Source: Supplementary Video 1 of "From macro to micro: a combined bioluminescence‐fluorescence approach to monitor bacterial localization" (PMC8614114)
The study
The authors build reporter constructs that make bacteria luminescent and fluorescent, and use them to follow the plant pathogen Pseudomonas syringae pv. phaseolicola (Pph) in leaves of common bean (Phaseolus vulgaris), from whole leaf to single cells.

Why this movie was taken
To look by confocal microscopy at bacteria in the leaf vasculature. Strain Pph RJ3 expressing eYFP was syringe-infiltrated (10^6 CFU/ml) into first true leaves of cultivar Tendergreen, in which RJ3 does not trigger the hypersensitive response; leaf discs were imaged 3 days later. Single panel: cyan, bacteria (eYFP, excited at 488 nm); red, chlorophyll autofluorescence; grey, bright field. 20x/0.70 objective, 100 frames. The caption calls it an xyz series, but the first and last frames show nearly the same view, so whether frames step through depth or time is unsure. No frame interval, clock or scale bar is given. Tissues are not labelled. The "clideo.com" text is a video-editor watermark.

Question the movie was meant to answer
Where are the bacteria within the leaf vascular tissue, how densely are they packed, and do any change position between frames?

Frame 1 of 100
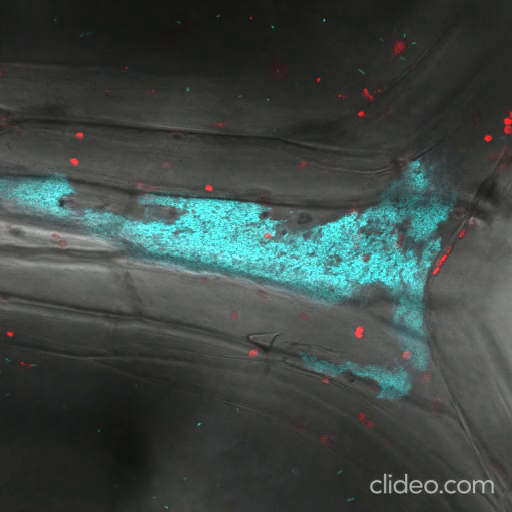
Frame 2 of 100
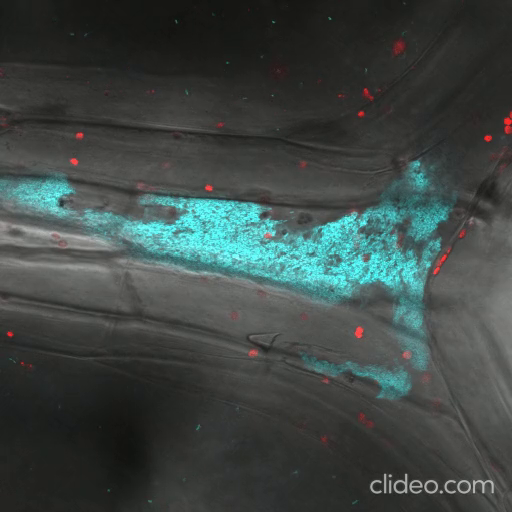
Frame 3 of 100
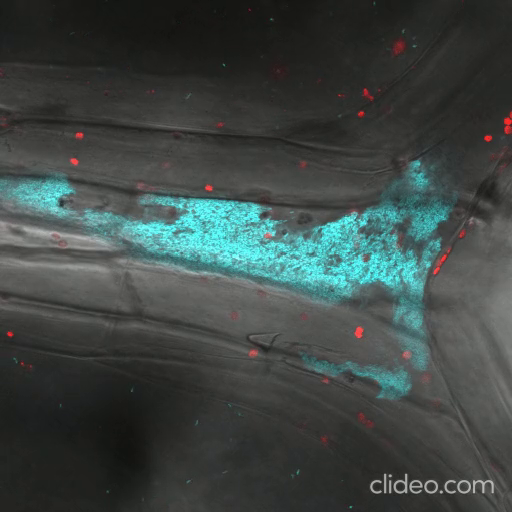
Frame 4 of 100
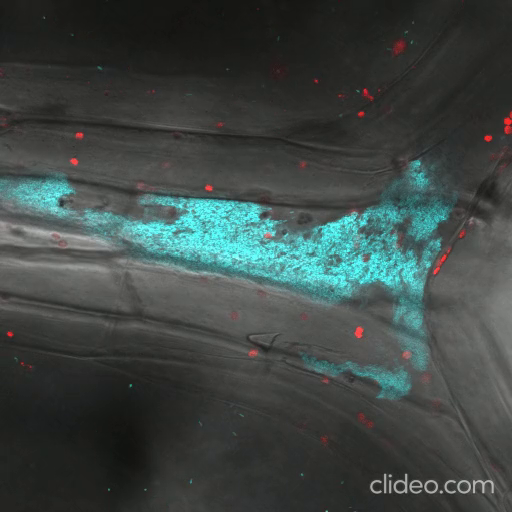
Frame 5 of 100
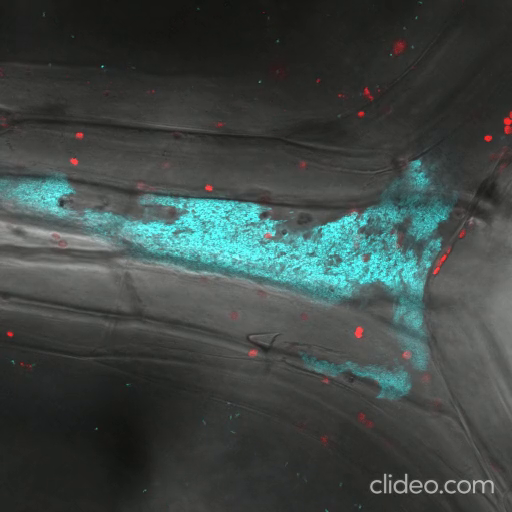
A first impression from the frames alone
Part of the colony slides as a cohesive body past a fixed part of the same colony. Frames show the junction lobe moving one way, by a few rod lengths, with its grain and edges travelling together. The packed channel, the lower branch and nearby chloroplasts keep their places. It is known that dense bacterial masses held by matrix can behave as soft solids that yield under stress. Inference: one continuous colony contains a solid-like region and a yielding region, so a pathogen population could occupy new space in tissue by mass sliding, without swimming and faster than growth would allow. The background mentions position changes but not movement of this kind. Driver unknown: fluid flow in the cut disc, tissue relaxation, matrix swelling, laser heating or drying.

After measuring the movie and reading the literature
Packed bacteria slide as a mass inside leaf
In one movie of a cut bean leaf, one end of a dense bacterial mass creeps sideways by several cell lengths while the packed bacteria and plant tissue next to it stay still.

In this single movie, the bean pathogen Pseudomonas syringae pv. phaseolicola fills a channel along a leaf vein and reaches a junction. The first reader said that the junction end slides as a cohesive body while the rest stays put. The movement is real; the stronger material claim is only partly supported. Nothing here tests the cause: there is no clock, depth stack, intact-leaf or mutant control, and the only other movie has no packed mass.

Following the bacterial texture step by step, the lobe centre travels 25 pixels up and right in 99 frames, the upper band 22 and the tip 16, about four to six lengths of a free rod. On a neutral grid, 16 of 16 lobe windows end up-right, but only 6 of 16 pass a strict reliability test; 5 of those 6 moved at least 10 pixels. In the channel 84 of 86 windows moved less than 1.5 pixels, the two exceptions lying at the lobe's edge, and all 15 in the lower branch stayed put. Walls beside the lobe and 20 of 22 red bodies moved less than one pixel. A focus change or drift would also alter the channel and walls, so neither explains the whole effect. The frames therefore behave as time, not depth (inference). Changing contrast in the lobe allows some vertical movement as well.

The lobe is soft. The tip slows, the strip by the far wall is drawn in late, and a dark opening appears below the tip. Direct matching of first to last frame fails in the lobe, as expected if the texture deforms, but this also limits precision. Bleaching-corrected cyan in the region stays within 4% while a dark gap fills 9.5-fold, which suggests redistribution, not net growth in view.

Is this one material with a solid and a yielding part? Mostly the evidence is against it or silent. Along the main boundary the cyan drops almost to zero. Moving and still grain meet through bright cyan at mainly two narrow contacts. Two masses, in separate cells or depths, are at least as likely. The drive may be pressure release, flow, swelling, drying or heating in the cut disc.

The source paper mentions movement in collenchyma in one sentence and cites this movie for density; Fig. 2 is static, and the supplementary figure images could not be displayed. The nearest known account is passive sliding and pressure-driven masses in Erwinia. What remains new is one grain-tracked live example in P. syringae: a new case of a known kind. Timed z-stacks in intact leaves at several laser powers would be the deciding test.

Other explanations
1. Focus change through a slanted mass (0.04 as the whole explanation). For: caption says xyz; lobe contrast changes. Against: 84 of 86 channel windows and the walls are unchanged, and lobe grain translates for tens of frames. Local vertical movement of the lobe may accompany the sliding.

2. Stage drift, or tissue carrying the lobe (0.02). Against: 20 of 22 red bodies and the adjacent walls move less than 1 px.

3. Compression or duplicate frames (0.01). For: 4-frame rhythm. Against: no duplicates; displacement accumulates only in the lobe.

4. Two separate masses, in different cells or depths, one sliding past or over the other (0.6; compatible with sliding). For: dark gap along most of the boundary. Against: two narrow bright contacts.

5. Active collective motility (0.1). Against: cohesive, persistent grain. No non-motile control.

6. Growth pushing (0.1). Against: no net gain in normalised cyan in view. Not excluded out of view, and no clock.

7. Drivers not separated: flow or pressure release in the cut disc, matrix swelling, drying, laser heating. Channel cyan falls 57 to 39, consistent with bleaching and so a real light dose.

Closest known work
Nearest: PMC13123061 (opened, passages), Erwinia amylovora review. Same: exopolysaccharide-dependent sliding without flagella in the apoplast, and 'multiplication pressure' with swelling matrix that drives bacterial masses through cortex. Differs: another genus; inferred from mutants and histology; no grain-level live record in the passages read. What is left as new: one live record in P. syringae of a packed mass translating beside a fixed one in leaf vein tissue.

PMC3988059 (opened, passages): Xanthomonas in Arabidopsis, live confocal. Same: non-moving aggregates with motile single cells; aggregates discharged from cut xylem. Differs: no packed mass displaced past a fixed one in tissue.

PMC12568390 (opened, passages): Mycobacterium smegmatis 'hydraulic sliding'. Same: passive mass advance without perceptible growth. Differs: agar.

PMC5569112 (opened, passages): Vibrio cholerae matrix swelling expands colonies 16% with growth negligible. Same: possible driver. Differs: no host.

PMC10799205 (opened, passages): P. syringae biofilm-like aggregates in Arabidopsis. Differs: fixed times; no movement found in the passages.

PMC12280811 and PMC4556710: search openings only, not opened.

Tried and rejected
- Focus and stage drift as the whole cause: rejected.
- Rigid-body motion of the lobe: rejected.
- My earlier reading of the step at y=205 as slip inside the colony: withdrawn; the still side has no bacteria.
- Continuity across the main diagonal boundary: tested, came out against.
- Direct frame 1 to 100 matching in the lobe: failed, so chained steps were used.
- Bright-field chain near the tip giving 5-6 px: spurious; direct matching gives 0.4-0.5 px.
- Source of the material filling the wake: unresolved.
- Physical speed: not estimated; no clock or scale.
- Video 2 as control: unsuitable; no packed mass, and wall and chlorophyll patches drift several pixels.
- Supplementary figure images: could not be displayed.

